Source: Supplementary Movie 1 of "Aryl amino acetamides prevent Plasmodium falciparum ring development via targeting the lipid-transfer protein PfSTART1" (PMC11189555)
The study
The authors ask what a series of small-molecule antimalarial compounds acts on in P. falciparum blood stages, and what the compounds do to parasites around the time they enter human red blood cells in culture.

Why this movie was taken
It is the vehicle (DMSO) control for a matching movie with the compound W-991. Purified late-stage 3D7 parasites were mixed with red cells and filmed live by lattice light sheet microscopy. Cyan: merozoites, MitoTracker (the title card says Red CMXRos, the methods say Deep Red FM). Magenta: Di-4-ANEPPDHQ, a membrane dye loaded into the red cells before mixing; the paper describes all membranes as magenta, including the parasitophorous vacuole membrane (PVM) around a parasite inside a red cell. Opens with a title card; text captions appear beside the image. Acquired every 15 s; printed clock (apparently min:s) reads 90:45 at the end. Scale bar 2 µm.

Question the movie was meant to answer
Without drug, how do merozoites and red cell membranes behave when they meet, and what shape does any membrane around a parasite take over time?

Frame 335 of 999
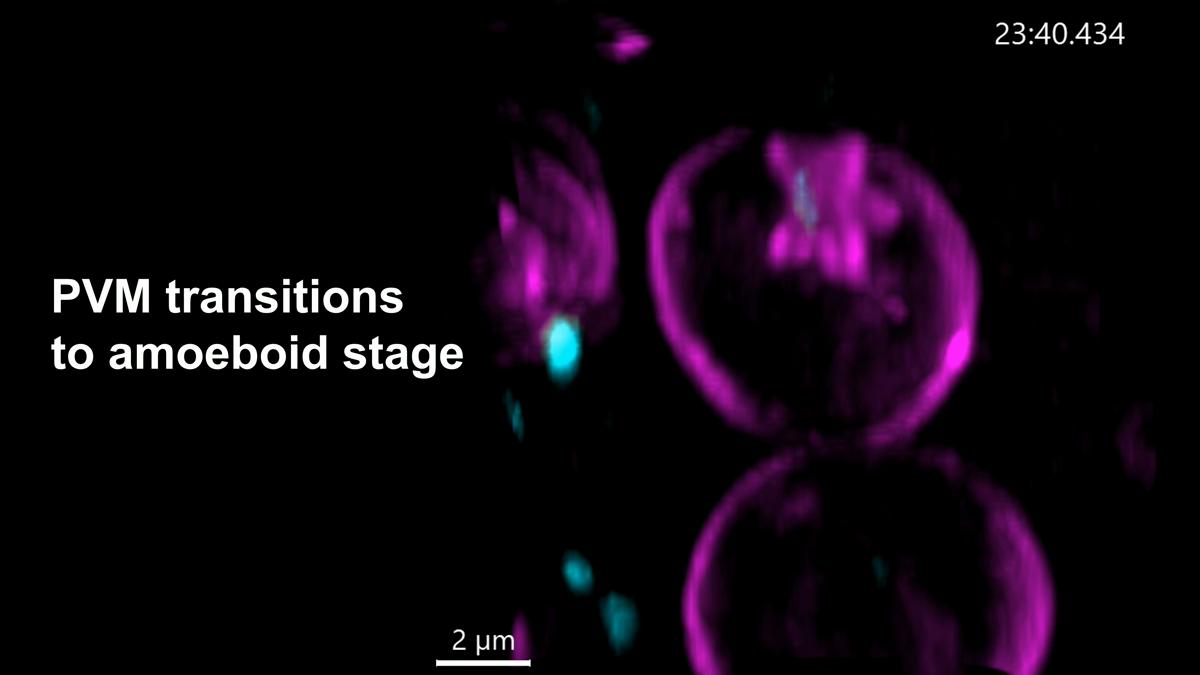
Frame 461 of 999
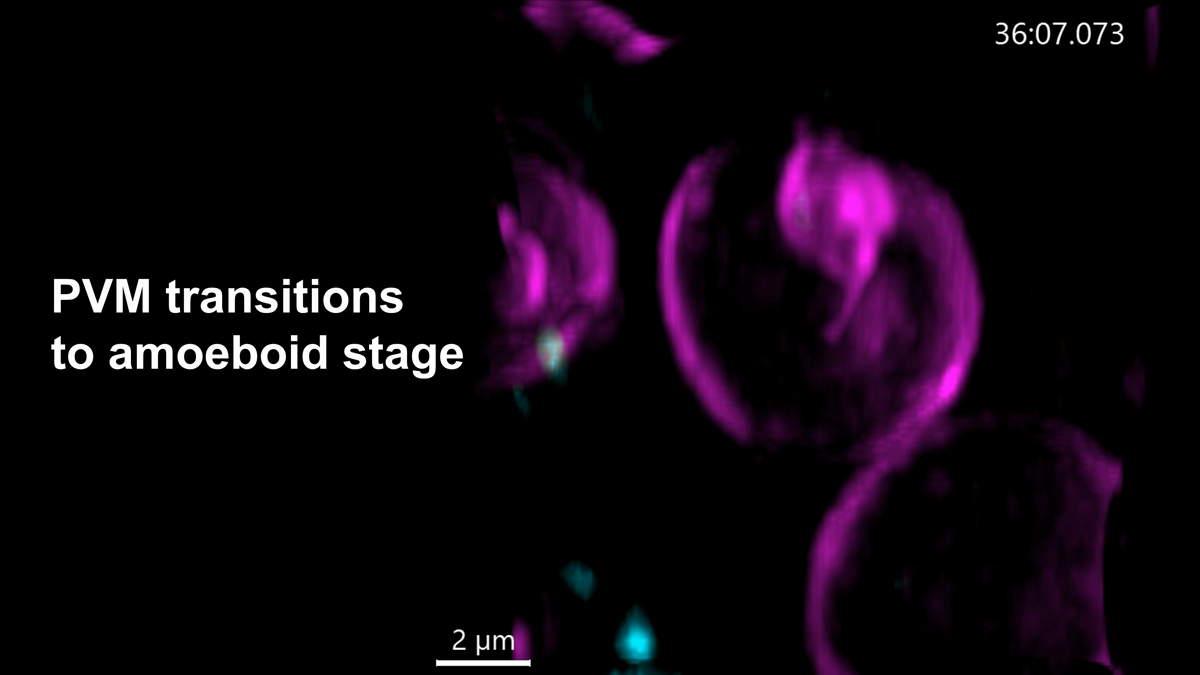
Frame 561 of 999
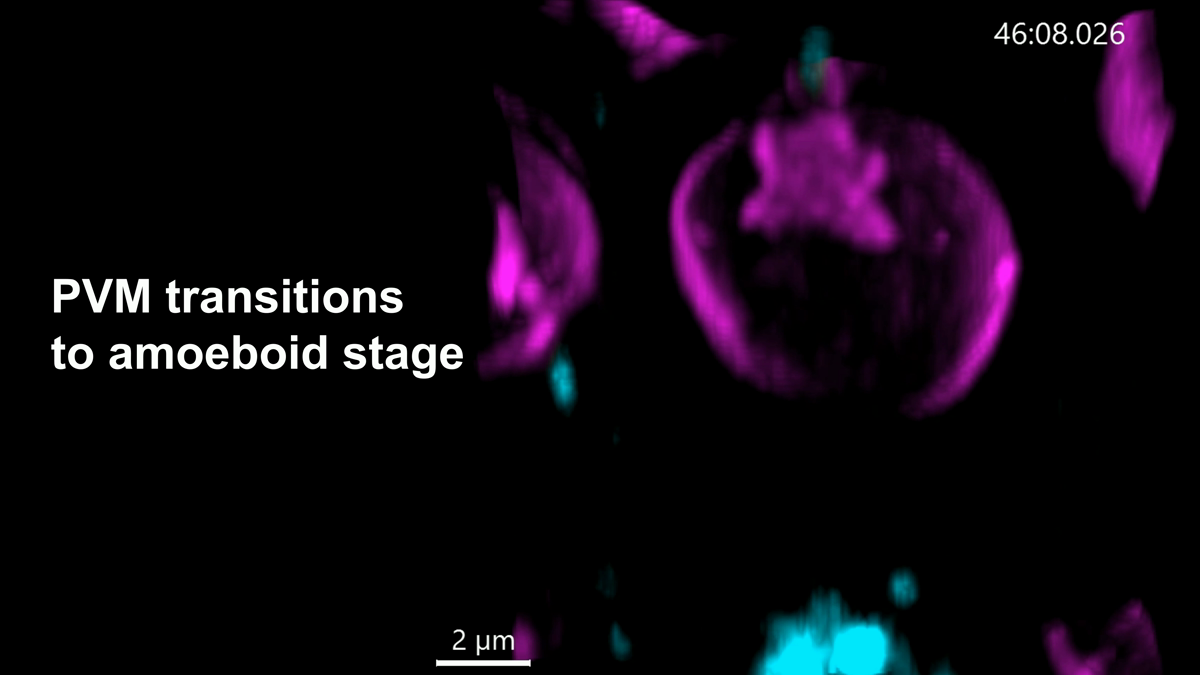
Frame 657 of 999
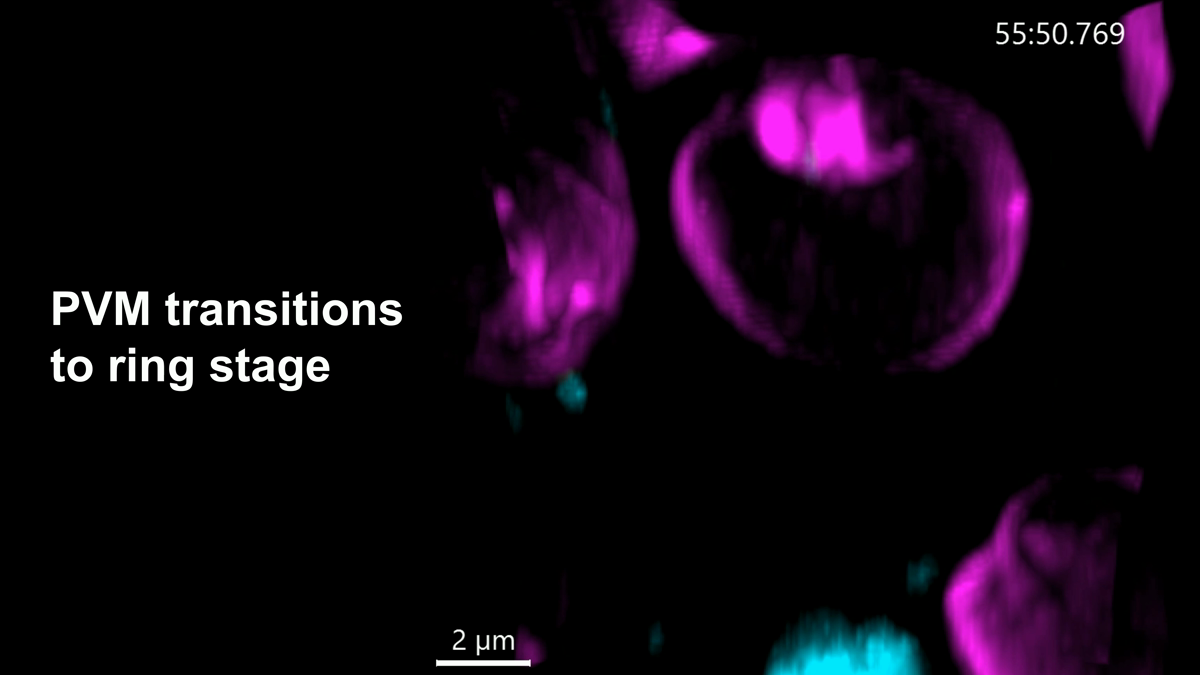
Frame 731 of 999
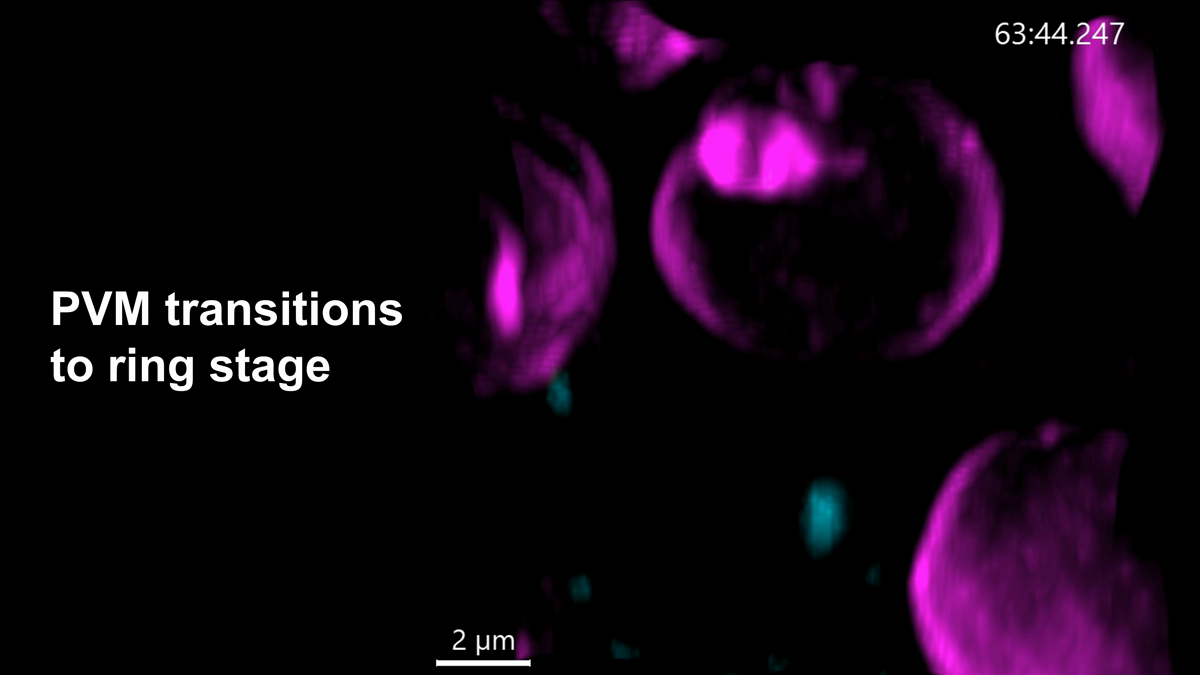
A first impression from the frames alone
A single long-lived PVM tail grows from one corner of the compartment and outlasts the changing arms. Seen: a small Di-4-ANEPPDHQ knob sits at one corner by 12:44 to 15:47, before the tail noted at 21:14. It is a thin strand at 21:14 to 36:07, often with a swollen tip (27:19, 35:31), curved at 36:07, straight at 61:55, and a stub from about 65 to 81 min. Short lobes come and go meanwhile, while the tail keeps re-forming at or near the same corner. Inference: this looks less like random pseudopods and more like a specialised site, either a filopodium-like arm wrapped in PVM or an empty PVM tubule, perhaps a forerunner of the later tubovesicular network. It carries no MitoTracker, which does not rule out parasite cytosol. Re-formation at exactly the same site is inferred across gaps and rotations.

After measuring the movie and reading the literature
Young malaria parasite keeps one waving membrane tail
In the one untreated parasite filmed, the membrane around it kept a single thin, swinging tail, up to about 2 µm long, at what looks like the same corner for about 40 minutes while its broader lobes came and went.

This rests on 1 of 1 untreated parasites in one displayed section. The test the finding most needs, tracking the tail base in 3D, could not be run, and the paper's only other movie (W-991) has no such tail.

After the merozoite enters and the host cell recovers its round outline, the membrane around the parasite spreads into a plate with changing lobes. At its lower right corner, away from the MitoTracker spot and facing host cytoplasm, a knob appears at about 12 min and lengthens into a thin strand by about 20 min. The observation is real. In frames 300 to 479 an automatic finder put an appendage in this direction in 45 of 59 images, against 14 of 59 in the next direction. After frame 480 the same finder does not favour the tail direction; overlays show it caught an outside membrane fragment and poor body outlines. Persistence to about 64 min therefore rests on unblinded reading of montages. Hand-marked lengths in 21 chosen images run from 0.83 to 2.09 µm, with an apparent width near 0.4 µm that is probably set by the optics.

The tail swung by 50 to 55 degrees between successive images at 341 to 345 and 459 to 461, while the marked base shifted by about 0.15 and 0.5 µm. This argues against a host fold. Dots in some images fit a tail leaving the section, but do not prove it. By about 70 min only a pointed corner is left, so the reader's interval is too long at the end. The swollen tip is occasional.

What the tail is remains open. The likeliest reading (about 60%) is a limb of the amoeboid ring, drawn out thin and wrapped in PVM. It lives and dies with the amoeboid phase and tapers out of broader lobes. Motile limbs and single-limbed forms are already described in PMC12116788, and they need PV6, which is PfSTART1. An empty PVM tubule (about 27%) is the main rival: constant thin width and mobility fit it, shrinkage does not. MitoTracker decides nothing because it labels only a spot in the parasite. Images 18 s apart cannot separate active from thermal motion.

The W-991 cell shows only a short bulge and a late small point. As one treated cell it neither replicates the finding nor tests the drug.

The source paper shows the same cell at 30 min in Fig. 7A, with what is probably the tail, unlabelled, and plots only overall shape for 30 min. What is left as new is one limb kept at one corner for about 40 min, in one cell. Key earlier live-imaging papers could not be opened, so I class it as a new case of a known kind.

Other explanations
Empty PVM tubule, an early tubovesicular-type extension: about 27%. For: uniform thin width, bead-like tip in some images, mobility. Against: shrinks as the parasite rounds, whereas a growing network would be expected to persist. MitoTracker absence does not help, since it labels only a spot in the parasite.
Leftover neck or strand from sealing of the vacuole: about 8%. For: one site. Against: appears only at about 12 min as a knob and grows; the free end lies in host cytoplasm and no link to the host membrane is seen in this section.
Edge-on sheet or host surface fold: about 4%. For: the view is a section or rendering, and a faint smear of host membrane lies behind the tip. Against: a narrow strand whose angle changes 50 to 55 degrees between successive images, continuous with the body in many images.
Rendering, deconvolution or display artefact: about 1%. Against: appears in many different images at changing angles.

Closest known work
Nearest: PMC12116788 (opened, passages): EMBO Rep 2025, early P. falciparum metamorphosis. Same: amoeboid form within minutes, multiple motile limbs that move relative to the body, single-limbed flask shapes, limbs attached to a central section; it cites jasplakinolide preventing amoeboid form; loss of PV6 (=PfSTART1) abolishes limbs. Left as new: one thin limb followed at one corner for about 40 min while others turn over, in one cell; the passages read do not describe this. It cites Grüring 2011, Riglar 2013, Sakaguchi 2016 and Bannister 2004, which I could not open and which may show it.
PMC8206130 (opened, passages): lattice light-sheet of invasion; protrusions from the parasite into the host cell with cytochalasin D. Differs: drug-blocked entry, not an established vacuole.
PMC7026401 (opened, passages): holotomography of elongating lipid membranes, and amoeba-like early rings. Differs: those membranes start at the host membrane.
PMC7566142 (opened, passages): parasitophorous duct hypothesis. Differs: no link to the surface seen here.
PMC5557482 (opened, passages): actin-1 knockout; does not resolve early ring function.
PMC4912828 and PMC4058088 (search abstracts only): tubovesicular network.

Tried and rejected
First ridge detector marked background in all directions and was rejected. The second favours the tail direction before frame 480 but not after, where it is confounded. Host fold and display artefact were tested by swing between successive images and width profiles. A consistently swollen tip was not supported by the profiles. MitoTracker absence as evidence for an empty tubule was rejected as uninformative. Searches did not return the 2011 four-dimensional imaging paper or ring electron microscopy papers. Not possible here: 3D base tracking, blinded scoring, cytosol marker, actin inhibitor, more untreated parasites.

